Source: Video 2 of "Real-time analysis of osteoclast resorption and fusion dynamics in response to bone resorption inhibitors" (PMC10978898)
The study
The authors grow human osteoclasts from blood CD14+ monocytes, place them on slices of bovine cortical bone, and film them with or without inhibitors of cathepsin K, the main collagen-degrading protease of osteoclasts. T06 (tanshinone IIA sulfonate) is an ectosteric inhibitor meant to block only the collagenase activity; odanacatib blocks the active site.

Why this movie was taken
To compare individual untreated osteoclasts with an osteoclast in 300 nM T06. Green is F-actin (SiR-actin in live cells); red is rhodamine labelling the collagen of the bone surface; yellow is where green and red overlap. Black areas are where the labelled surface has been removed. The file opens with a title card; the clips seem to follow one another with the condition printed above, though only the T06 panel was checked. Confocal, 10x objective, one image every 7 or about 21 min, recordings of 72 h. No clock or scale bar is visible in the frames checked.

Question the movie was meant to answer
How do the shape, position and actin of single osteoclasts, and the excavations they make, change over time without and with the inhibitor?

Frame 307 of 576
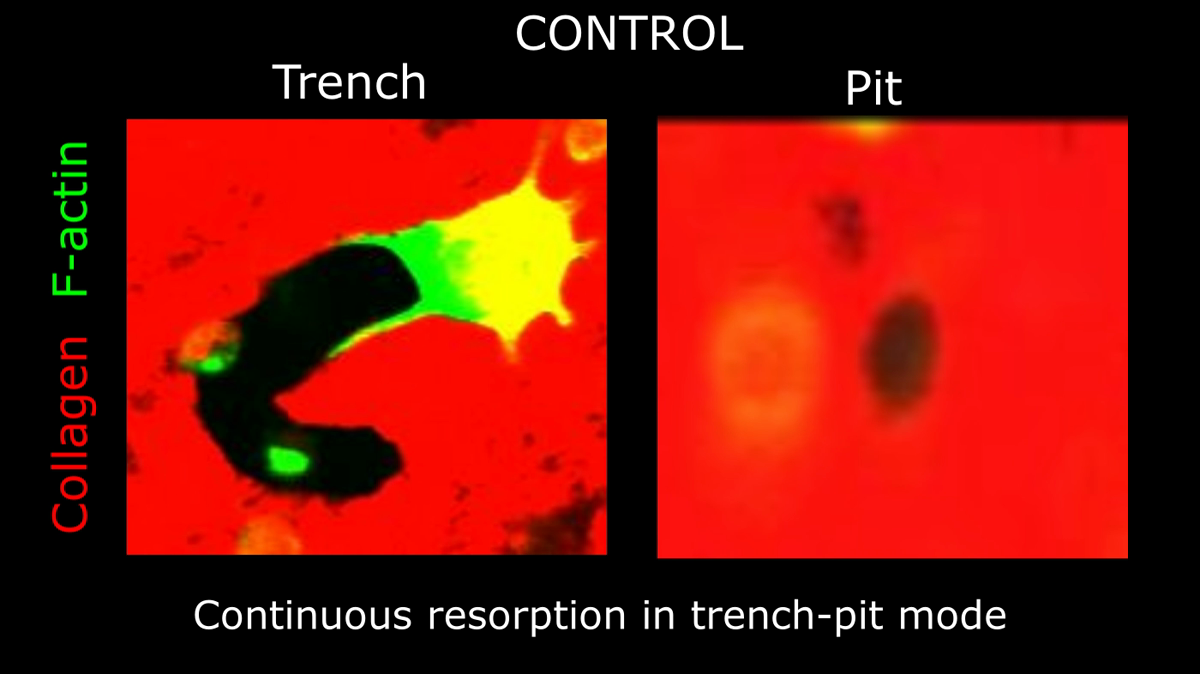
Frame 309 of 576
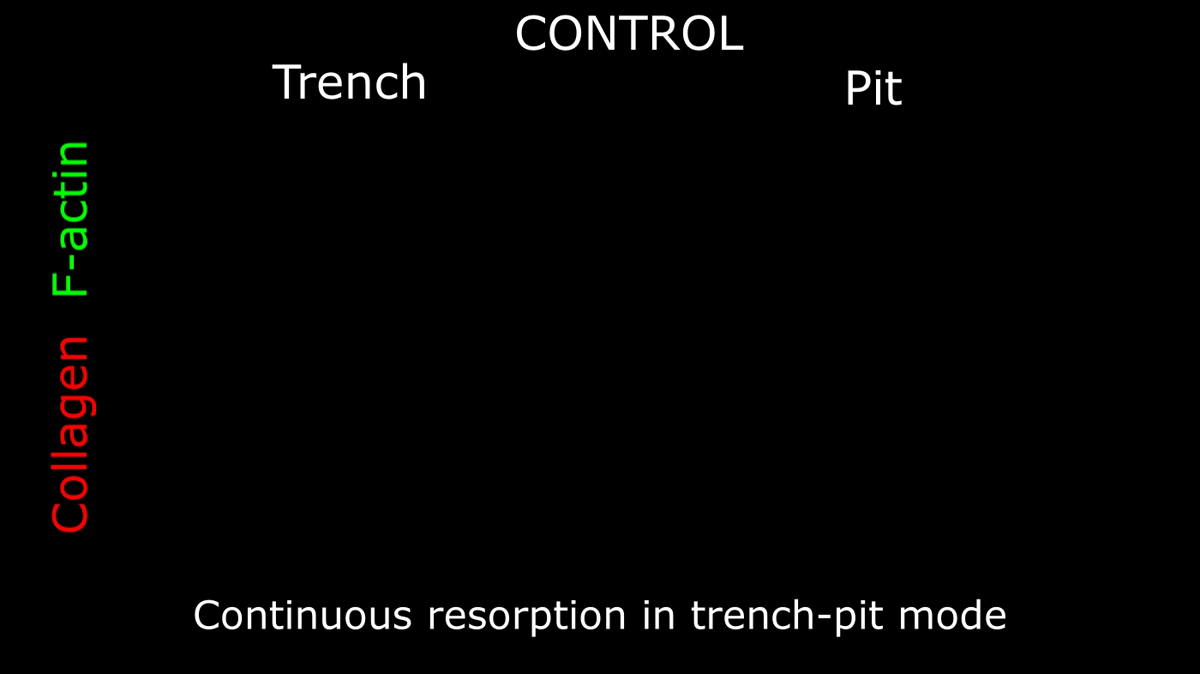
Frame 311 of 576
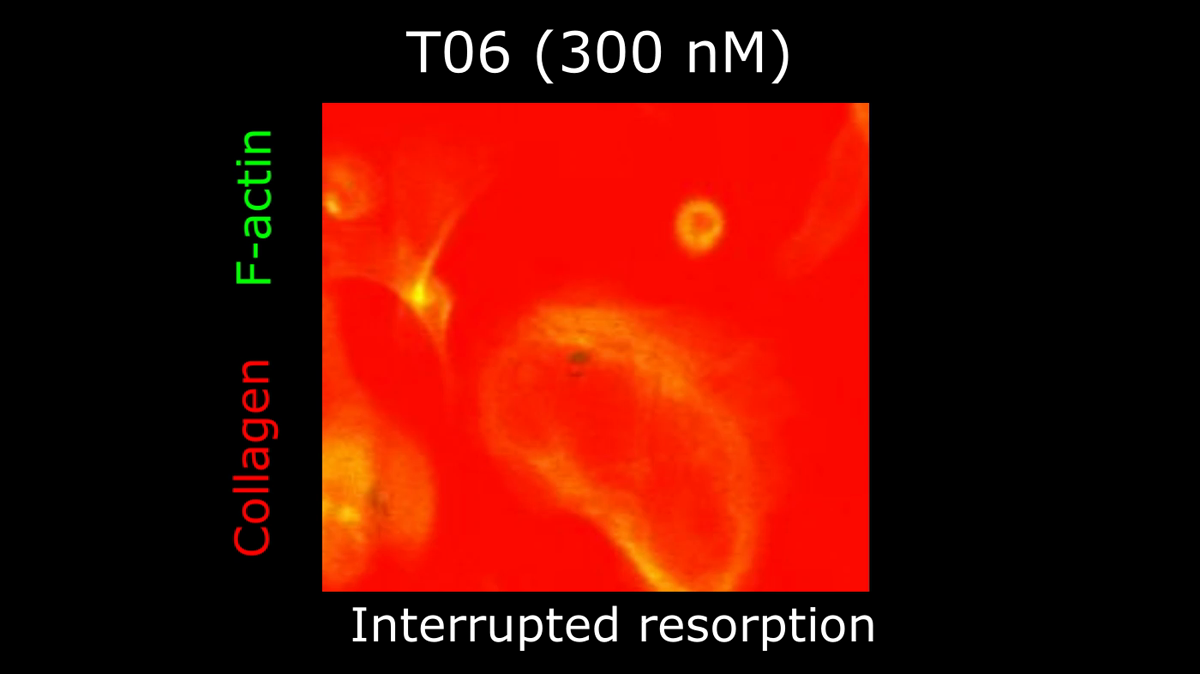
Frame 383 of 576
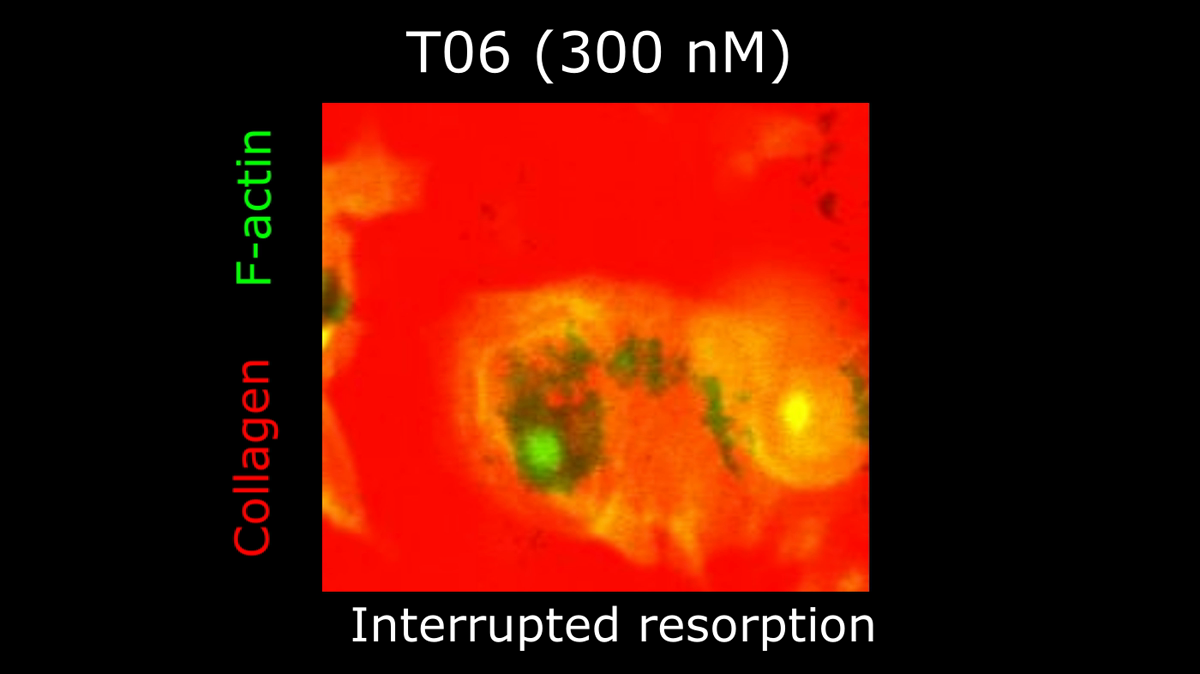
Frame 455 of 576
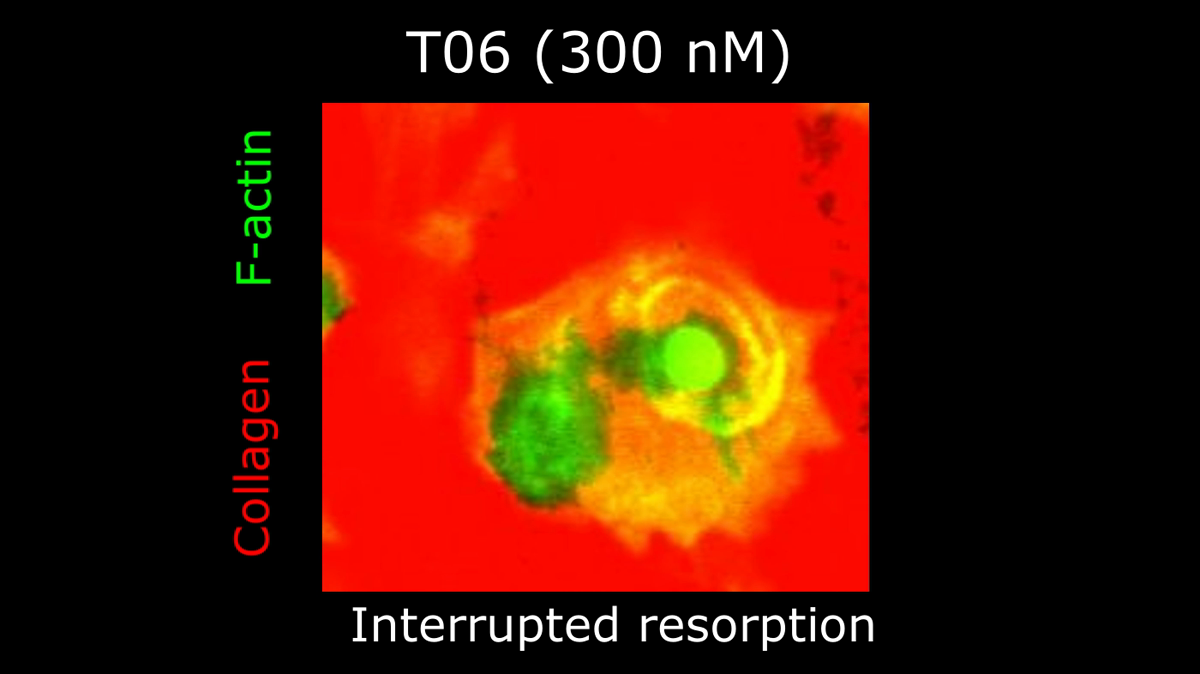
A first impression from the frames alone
Superficial collagen loss starts in a ragged horseshoe inside the peripheral actin band, hours before any compact actin core. Seen: rhodamine is lost at spots and an arc on one flank (329-345), then a streak on the other (361), then patches between them (378-383). The loss follows the inner margin of a broad, weak actin band and encloses labelled islands. The first actin core is only evident around 378, inside bone already partly cleared. The streak at the second site is present by 361, but its core appears only by 443. Established: a tight sealing zone and ruffled border are thought to be needed for excavation, and podosomes can carry membrane metalloproteases. Inference: there may be an early, shallow collagenolytic phase under a podosome belt, perhaps driven by MMPs or residual cathepsin K activity, which a collagenase-selective inhibitor makes visible by slowing the next phase.

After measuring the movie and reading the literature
Bone label fades patchily before dense actin forms
In 2 of 5 bone-resorbing cells checked, both given low doses of cathepsin K inhibitors, the labelled bone surface faded in ragged patches inside a wide, weak actin ring before a dense actin mass formed there, while 2 of the other 3 cells did not show this order.

What is untested comes first: no file here shows whether the early actin ring seals, whether acid is present, which enzyme acts or how deep the early loss goes. The result is an order of events, clear in 2 of 5 cells checked.

An osteoclast is expected to seal itself to bone with an actin ring and dig within it. The large cell in 300 nM T06 carries a broad, weak, closed actin band from the first frame. Beneath it the red label fades first at spots, then along a left-hand arc, then in a right-hand streak and the patches joining them. The dense actin core follows about 12 h after measurable loss at one site and about 20 h at the other. The cut-off for the core is below early noise, so the timing also rests on the eye. The second core forms beside the streak, not on it.

The fading is mostly lasting removal: when the cell leaves the streak, it stays dark to the end. It levels off near 100 on the display scale against 50-60 in the finished pit, which fits partial removal of a label 5.7 um deep, but blur could imitate this. Red is clipped over about 80% of the field, the horseshoe area was slightly dim beforehand, one nearby patch dimmed and recovered, and mottling comes and goes without cells elsewhere. The ragged outline may therefore partly be bone texture.

A cell in 15 nM odanacatib repeats the order: dark patches inside thin actin rings, two rings becoming one, then a green mass. Its loss began centrally, so the horseshoe itself was seen once. An untreated cell hints at the same order. Against it, the control trench shows core and loss together (a biased measure), and another cell in 300 nM T06 shows no patchy stage at coarse sampling. An effect of the drugs is therefore not shown.

The best reading, an inference, is slow removal inside a large immature sealing ring, with residual cathepsin K sufficient; the paper places the active enzyme at the inner edge of the sealing zone. A metalloprotease stage without a seal has no evidence here, and the ring at onset weakens it.

The paper's Fig. 4B shows this cell's early patches and final streak without discussing them. The nearest paper opened says removal can begin within sealing zones of varied shape and size. What remains new is the patchy onset and its lead over the dense core. The images of Fig. S4 could not be seen.

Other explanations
(a) MMP-driven loss under a podosome belt with no seal: about 10%. For: loss precedes a compact core. Against: a ring encloses the onset, clearly in ODN; no MMP evidence.
(b) Clipping, bone roughness or uneven label: about 10% as the whole account, about 60% as a contributor to the ragged shape. For: 80% clipping; cell-free mottling in the control trench (by eye) and across a field in Video 3; slight dimness beforehand. Against: the losses grow under the cell, deepen and stay.
(c) Reversible dimming by cell or debris: under 5% for the horseshoe and streak, likely for the upper patch.
(d) Pre-existing openings in the bone: about 5%. A spot exists at 311, but horseshoe R falls from 244 to 119 by 361.
(e) Dense core is merely actin filling an existing pit: about 50%, compatible with the best explanation.
(f) Stage made visible only by inhibitor: cannot tell. Both clear cells were inhibited, but control example 1 hints at the same order, a second T06 300 nM cell lacks it at coarse sampling, and the control trench has core and loss together at about frames 57-65 (biased measure).

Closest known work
Nearest, opened by passages: PMC5482982, same laboratory and assay. Sealing zone formation and collagen removal start together; in about 20% of trenches removal began 'within a SZ that could take different shapes and sizes' (data not shown). Same: removal within irregular sealing zones. Left as new: the patchy onset and its lead over a dense actin core, in 2 of 5 cells.
PMC7460581 (opened by passages): residual CatK, trench mode, traffic of labelled collagen; no patchy onset in the passages read.
PMC6976634 (not opened; abstract opening): nascent sealing zones precede sealing rings, and L-plastin-null osteoclasts make superficial pits; mouse, no live collagen loss in the part seen.
PMC1779809 and PMC9255968 (not opened; abstract openings): podosome to sealing-zone assembly and core architecture.

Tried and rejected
Duplicates removed, drift negligible. Overlying-cell shading rejected for the streak by its uncovered darkness, but a reversible patch was found nearby. Pre-existing dimness: small contribution. The control-specks measurement failed because the mask included the black margin; cell-free mottling is by eye only. The dark counts in the control trench carry the same kind of constant margin offset (about 7560 px), so only their rise is used. Core thresholds of 50 and 70 were triggered by the ordinary actin band and are unusable. One script ended in an index error and one in a memory error; only what they printed is used.

